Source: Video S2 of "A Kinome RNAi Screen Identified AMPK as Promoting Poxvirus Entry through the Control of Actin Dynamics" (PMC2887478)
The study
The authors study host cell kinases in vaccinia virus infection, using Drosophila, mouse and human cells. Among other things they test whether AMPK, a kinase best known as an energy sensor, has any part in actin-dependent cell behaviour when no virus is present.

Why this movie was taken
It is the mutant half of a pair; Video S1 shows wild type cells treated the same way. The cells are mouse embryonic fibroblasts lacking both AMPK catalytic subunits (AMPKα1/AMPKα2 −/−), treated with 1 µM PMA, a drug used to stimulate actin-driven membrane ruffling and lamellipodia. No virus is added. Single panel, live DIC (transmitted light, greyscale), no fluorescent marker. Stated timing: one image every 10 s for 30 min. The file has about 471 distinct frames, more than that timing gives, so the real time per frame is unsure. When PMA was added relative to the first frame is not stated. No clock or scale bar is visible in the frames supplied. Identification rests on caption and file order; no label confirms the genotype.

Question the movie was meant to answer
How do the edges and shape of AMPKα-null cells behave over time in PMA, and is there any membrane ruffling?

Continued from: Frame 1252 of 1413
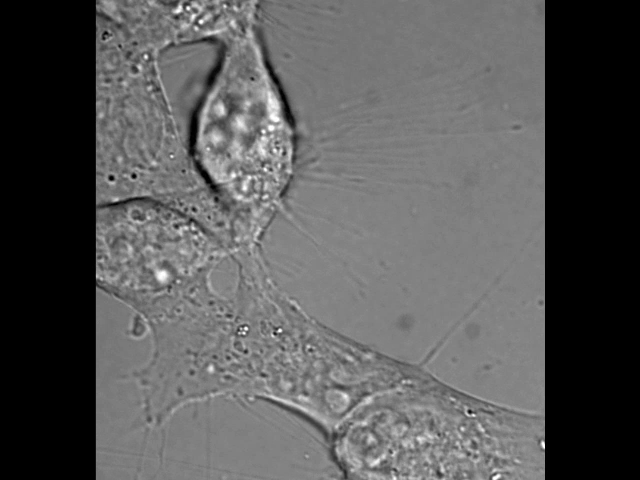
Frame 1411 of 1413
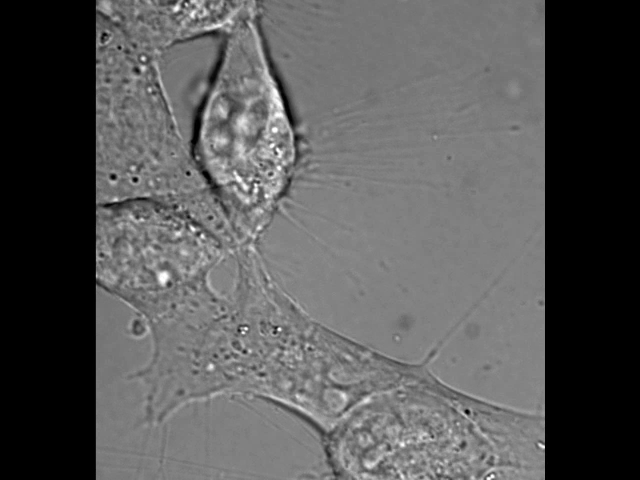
The central cell has settled into a compact teardrop, and the remaining tension reshapes its necks more than its body. The outer margin barely moves, though small knobs return at the fibre roots. The lower end narrows into a tapered neck, while its border with the left-hand cells again becomes visible farther toward the bridge, without showing separation. At the opposite end, the upper cell's edge gradually straightens and draws back from the gap, making the corner at their shared neck sharper. The longest fibre still holds its distal end almost in place.

The lower cell's nucleus continues its slow return toward the scalloped side. Its upper margin sharpens into a peak at its long tether, whose root thickens late. Probably the edge is tightening around this anchored point, although membrane may also be drawn along the tether.

Through the end, these presumed AMPK-null cells retract, tighten and probably bleb, with no obvious lamellipodium or travelling ruffle. The wild-type movie differs plainly: its cells hold broad lamellipodia whose bright folds form and sweep inward repeatedly. That fits a poor PMA ruffling response without AMPK, but two fields of unlike cell density cannot settle the cause.

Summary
Fibroblast shape reflects a balance between actin-driven protrusion, cortical tension and adhesion. Here withdrawal wins. Times below assume that the file spans the stated 30 min; 10 s per distinct frame would give about 78. The central cell starts broad and flat (frame 1) and creeps slowly toward its left-hand neighbours. All cells then jump between frames 55 and 58, most likely a pause in recording; the wild-type movie has a similar break, so PMA was probably added there. The creep continues unchanged until about frame 330 (about 7 min), when the central cell begins a rapid withdrawal. It peaks near frames 380–395 (about 8 min), with the outer margin moving about eight times faster than before and twice as far as the nucleus, then decays. By frame 817 (about 17 min) the body is narrow and steep-edged, and by frame 1411 it is a still teardrop held between the upper cell and the bridge below. In all, the nucleus moves nearly one nuclear width and the margin well over one and a half. The lower cell stays spread; it slides toward the bridge until about frame 400, and its nucleus later drifts back. Small probable blebs come and go. Myosin contraction is the likely cause, but weakening adhesions with elastic recoil would look similar; neither was measured.

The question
The edges mainly retract and tighten, and I saw no travelling ruffle or broad lamellipodium. A small fold at the lower cell's left end (about frames 577–613) stays in place and becomes a blurred lip; the knobbed lower band (frames 397–520) rides inward with the cell. In the wild-type movie, broad lamellipodia throw up bright folds that sweep inward again and again, many lasting long enough to be seen at the sampling used here. The descriptive answer is therefore fairly clear for these few cells. The wild-type cells already had lamellipodia and small ruffles before their break, and the central mutant cell was already withdrawing before its own, so part of the difference may precede PMA. The support for AMPK is partial: genotype is unlabelled, drug timing is inferred, the two fields differ in cell density, and rescue and more cells are needed.

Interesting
1. The central cell's withdrawal is a surge, starting about 90 images after the break and fading smoothly (frames 330–650). The timing is well supported, but the cause is unknown: a delayed PMA effect, successive adhesion failure or a spontaneous contraction. Imaging paxillin and myosin light chain in many cells, with and without PMA or a myosin inhibitor, would separate these.

2. Long retraction fibres outlast the margin's withdrawal, and the longest keeps its far end fixed (frames 319–1411), while a bead on another drifts back toward the cell (frames 835–1120). Persistence is well supported. Beads could be membrane being retrieved, residual adhesions or, more speculatively, early migrasomes, which form by local swelling of retraction fibres (PMC9950420). Integrin and tetraspanin-4 imaging, or electron microscopy, could distinguish them.

3. Neighbouring cells respond unequally: the central cell collapses toward its neighbours and ends suspended between two necks, while the lower one stays spread. This suggests that contacts carry load, though its free side may simply adhere less well. A curved seam beside the lower cell's nucleus may be a cell border, so that region could be two cells. Cutting a neck by laser and measuring recoil, with a membrane marker and traction-force imaging, would test this.

